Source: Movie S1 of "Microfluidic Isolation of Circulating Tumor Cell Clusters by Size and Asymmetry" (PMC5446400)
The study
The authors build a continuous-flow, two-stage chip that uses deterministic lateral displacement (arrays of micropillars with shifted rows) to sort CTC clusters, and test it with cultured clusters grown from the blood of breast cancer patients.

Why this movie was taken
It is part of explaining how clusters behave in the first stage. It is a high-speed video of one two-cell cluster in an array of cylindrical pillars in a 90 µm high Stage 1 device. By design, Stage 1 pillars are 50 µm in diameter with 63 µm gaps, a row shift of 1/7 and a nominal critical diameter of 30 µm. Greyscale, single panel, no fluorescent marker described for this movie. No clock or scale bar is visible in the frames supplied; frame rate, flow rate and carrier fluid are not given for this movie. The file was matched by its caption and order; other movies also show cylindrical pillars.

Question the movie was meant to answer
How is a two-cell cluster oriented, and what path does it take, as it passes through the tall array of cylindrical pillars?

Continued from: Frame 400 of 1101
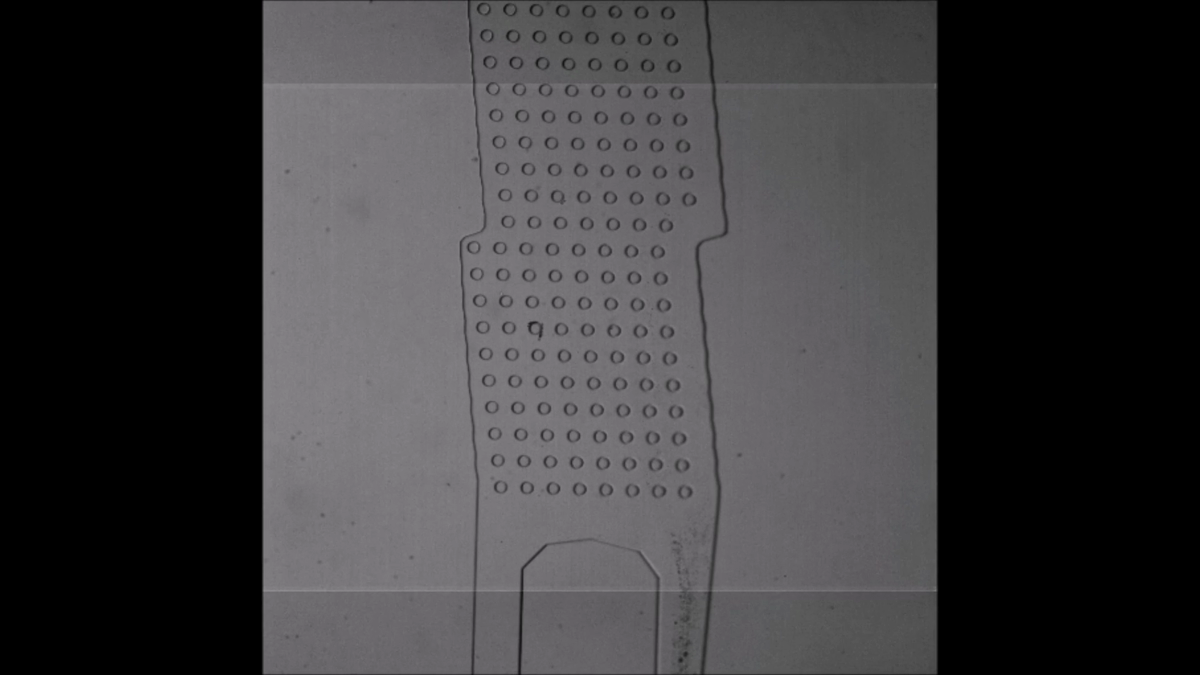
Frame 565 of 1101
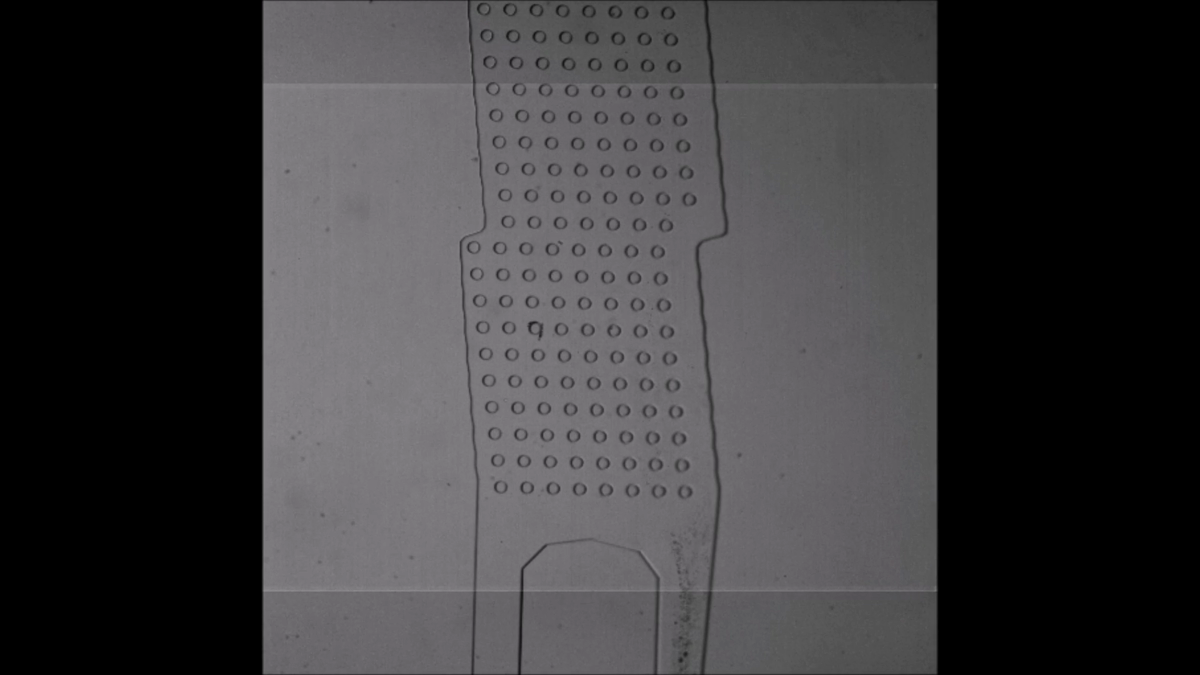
The doublet has slipped behind its column, a zigzag step. From the outlet-facing side of the eighth-row pillar it was drawn about 50 µm against the tilt and passed the ninth-row pillar of the same column on the other side, around frames 475-500. Both rows lie above the segment boundary, so the step tests the sorting: a pair held to the tilt-facing side of the pillars would have been bumped. As it passed, its axis pointed toward the pillar and the inner cell all but brushed the surface. It turned one way leaving the eighth-row pillar and the other way around the ninth, its two cells staying together.

The pair then swung back with the tilt across the boundary, where the pillar pattern steps back, to the upstream shoulder of a tenth-row pillar. It travelled about 175 µm at half its previous pace. It was slowest between the eighth and ninth rows and again just behind the ninth pillar, where fluid is nearly stagnant; brief contact or weak adhesion may add to this. The cells are about 10 µm apart in view here, so the axis is partly tilted into the depth.

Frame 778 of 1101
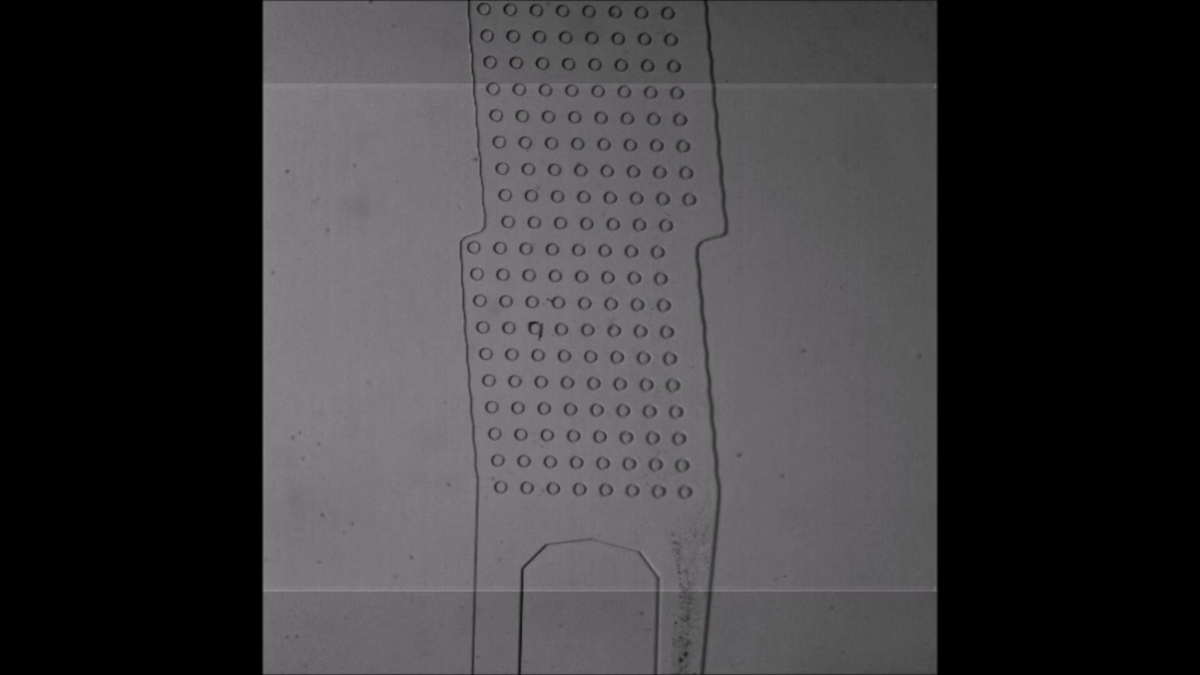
The doublet has slipped behind a pillar column again. It first hugged the tilt-facing sides of the tenth- and eleventh-row pillars, passing the eleventh with its centre only about 6 µm from the surface, its axis tangent, and the near surfaces probably touching. It then crossed below that pillar and reached the flank of the twelfth-row pillar on the other side of the same column. Over about 250 µm it ended roughly 45 µm against the tilt while the column moved about 30 µm with it. All of this lies within the lower segment, so zigzagging fits and bumping does not.

The two cells are plainly separate, about 14 µm apart. The pair rolled by more than half a turn as it rounded the eleventh-row pillar, and is now reversing its turn beside the twelfth, its axis pointing toward the pillar and the inner cell at or near the surface. It moved at only about 0.7 µm per frame in two stretches, just upstream of the eleventh row and between the eleventh and twelfth, then sped up into the gap. Near-stagnant fluid explains this; contact could add to it. The material on the lower pillar still holds.

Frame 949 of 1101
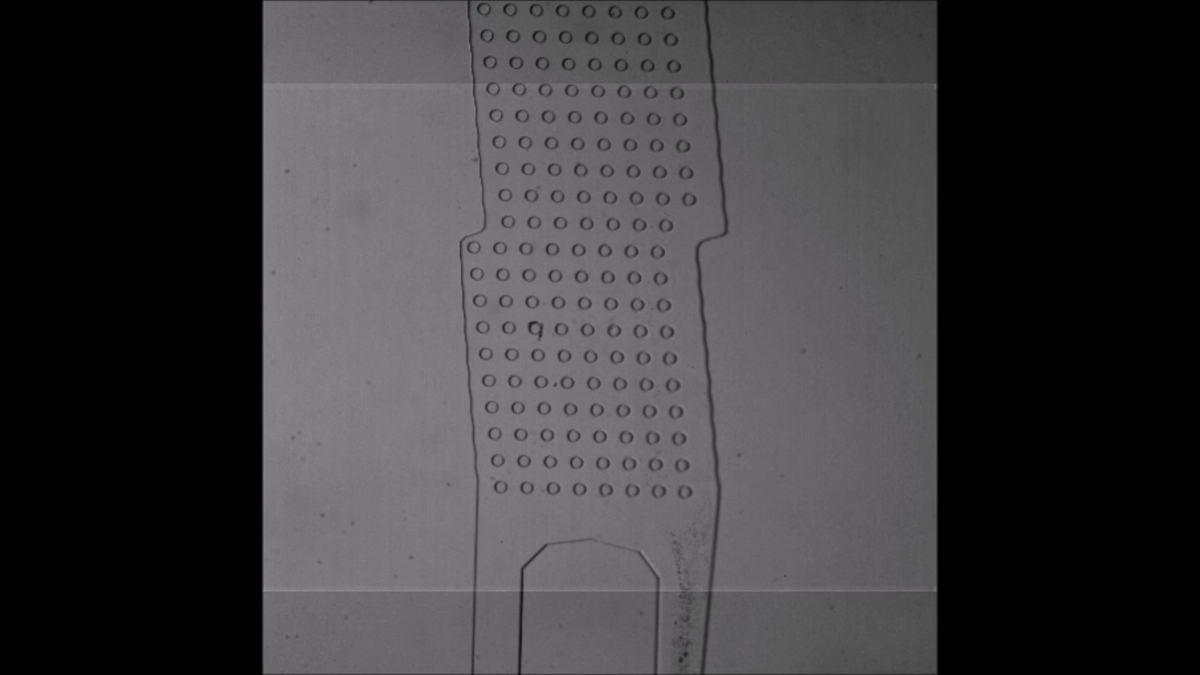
The fluid has carried the doublet clear of the twelfth-row pillar to about mid-gap in the fifteenth row, still on the side away from the tilt of the column it slipped behind. The second slip is thus complete. Over about 365 µm it shifted roughly 25 µm with the tilt, while the columns shifted about 40 µm. It passed the thirteenth-row pillar at about 14 µm from its centre to the surface, and the gap to that column has widened since, as the next column slowly closes in from the other side. That is zigzag behaviour between slips.

Its average pace is about twice that of the last two stretches, and faster near the end. The earlier slowing was temporary, from near-stagnant fluid or brief contact, not firm adhesion.

The pair travelled mostly lengthwise, its cells about 14 µm apart, but turned end-on twice, around frames 863-875 and 943-945, when the cells overlapped into one dot. It is just reopening from the second. It can therefore stand briefly along the channel's depth but does not stay there in this stretch.

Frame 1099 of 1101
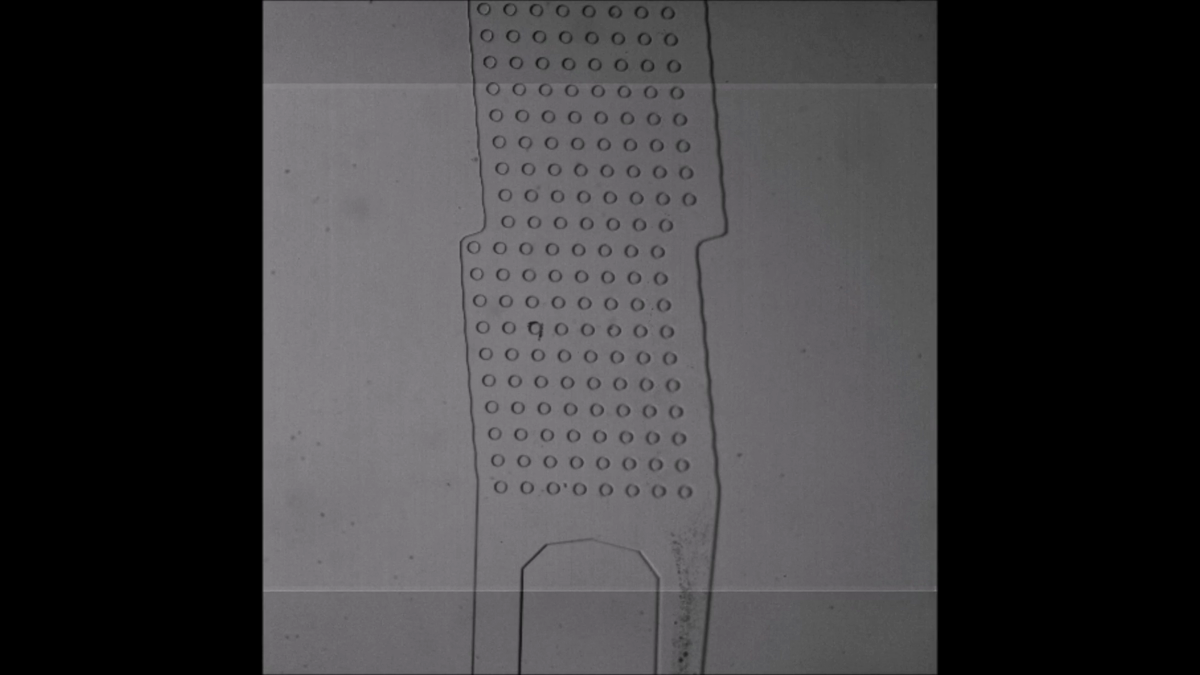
The fluid has carried the doublet to the last pillar row, above the fork, through four rows (about 430 µm). It stays between the same two columns and moves somewhat faster than before, so nothing visibly traps it.

Its sideways shift of about 40 µm is close to the columns' 50 µm, but the channel walls slope the same way by 30-40 µm over this stretch, so most of the drift is probably the stream itself. Its centre remains about 25 µm from the nearest pillar surface, too far for a 14 µm wide pair to be pushed by contact. This fits riding the stream between slips and does not argue for bumping. Over the whole visible path it gained only about 35 µm sideways in 2 mm, far less than column-following would give, as expected if its effective width is below the critical size.

The pair spent most of this stretch within about 25° of the flow, its cells about 14 µm apart. It turned end-on around frames 1013-1021 and again from about 1083, and is still foreshortened to about 9 µm here. It has not yet entered an outlet.

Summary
The chip sorts clusters by size: tilted pillar columns bump clusters wider than the critical diameter sideways, while narrower ones follow the streamlines and periodically slip behind a pillar. A spotlight over a dimmed, held image marks the doublet at the start; by frame 82 the fluid is carrying it and its two cells are visible, about 14 µm apart. It drifted almost straight while the next column closed on it, and ran against that column at the seventh and eighth rows. It then slipped behind the column twice, between the eighth and ninth rows (around frames 400-500) and, after the segment boundary, between the eleventh and twelfth (around frames 675-780). Its pace halved around these crossings and then recovered. At frame 1099 it reached the last row, having gained only about 35 µm sideways in 2 mm; following the columns would have given about 180 µm. The cells never separated or stayed attached to a pillar. Times are frame numbers only, because the frame rate is unknown.

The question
The movie answers both parts for this one pair. Its path was zigzag: two slips, at frames 400-565 and 565-778, with riding of the streamlines before and after, so it was sorted as a particle below the critical diameter. The boundary between rows nine and ten shifts the pattern, so the spacing of the slips is not a clean seven-row period.

Its orientation was mostly lengthwise. While it moved, the two cells were seen well apart (over 11 µm) in about 85% of frames; in two thirds of those the axis lay within 30° of the flow, and in under 10% it lay close to crosswise. It still tumbled: it swung through crosswise near pillars, in opposite senses beside pillars on opposite sides, as local shear would drive it. It shrank to an end-on dot in six short episodes (near frames 190, 260, 870, 944, 1017 and 1090), about 6% of the time. The authors' caption says such clusters tend to align along the vertical axis. If that means along the flow, the movie supports it; if it means the channel's depth, the movie shows only brief passages through that posture.

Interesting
At its closest approaches, to the eighth- and eleventh-row pillars, the pair lay tangent to the surface, its centre only 6-7 µm away. It was probably touching and presenting one cell's half-width, and it slipped behind the column straight afterwards. Rolling along the pillar on the narrow side could explain why a doublet escapes bumping. The position is well measured; the cause is not, because if the cells touch the pair is only about 28 µm long, below the nominal 30 µm and below the roughly 35 µm given by the usual empirical formula (PMC8951003). Comparing doublets with single beads of 14 and 28 µm would separate shape from size.

The pair slowed to about a third of its usual pace between pillars at the crossings. Near-stagnant fluid is the simplest cause, with brief cell adhesion possible. Beads of matching size and pillars with an anti-adhesive coating would separate the two.

Material held to one pillar throughout, and grains stayed in the outlet branch on the side toward which the columns tilt. Another movie of this device shows blood leaving by the opposite branch, so the grains lie on the product side. If they are cells, they could be settled or adhering clusters and mean lost recovery. Their persistence is clear, their identity unknown. Viability and epithelial-marker staining, plus flushing at higher flow, would test this.

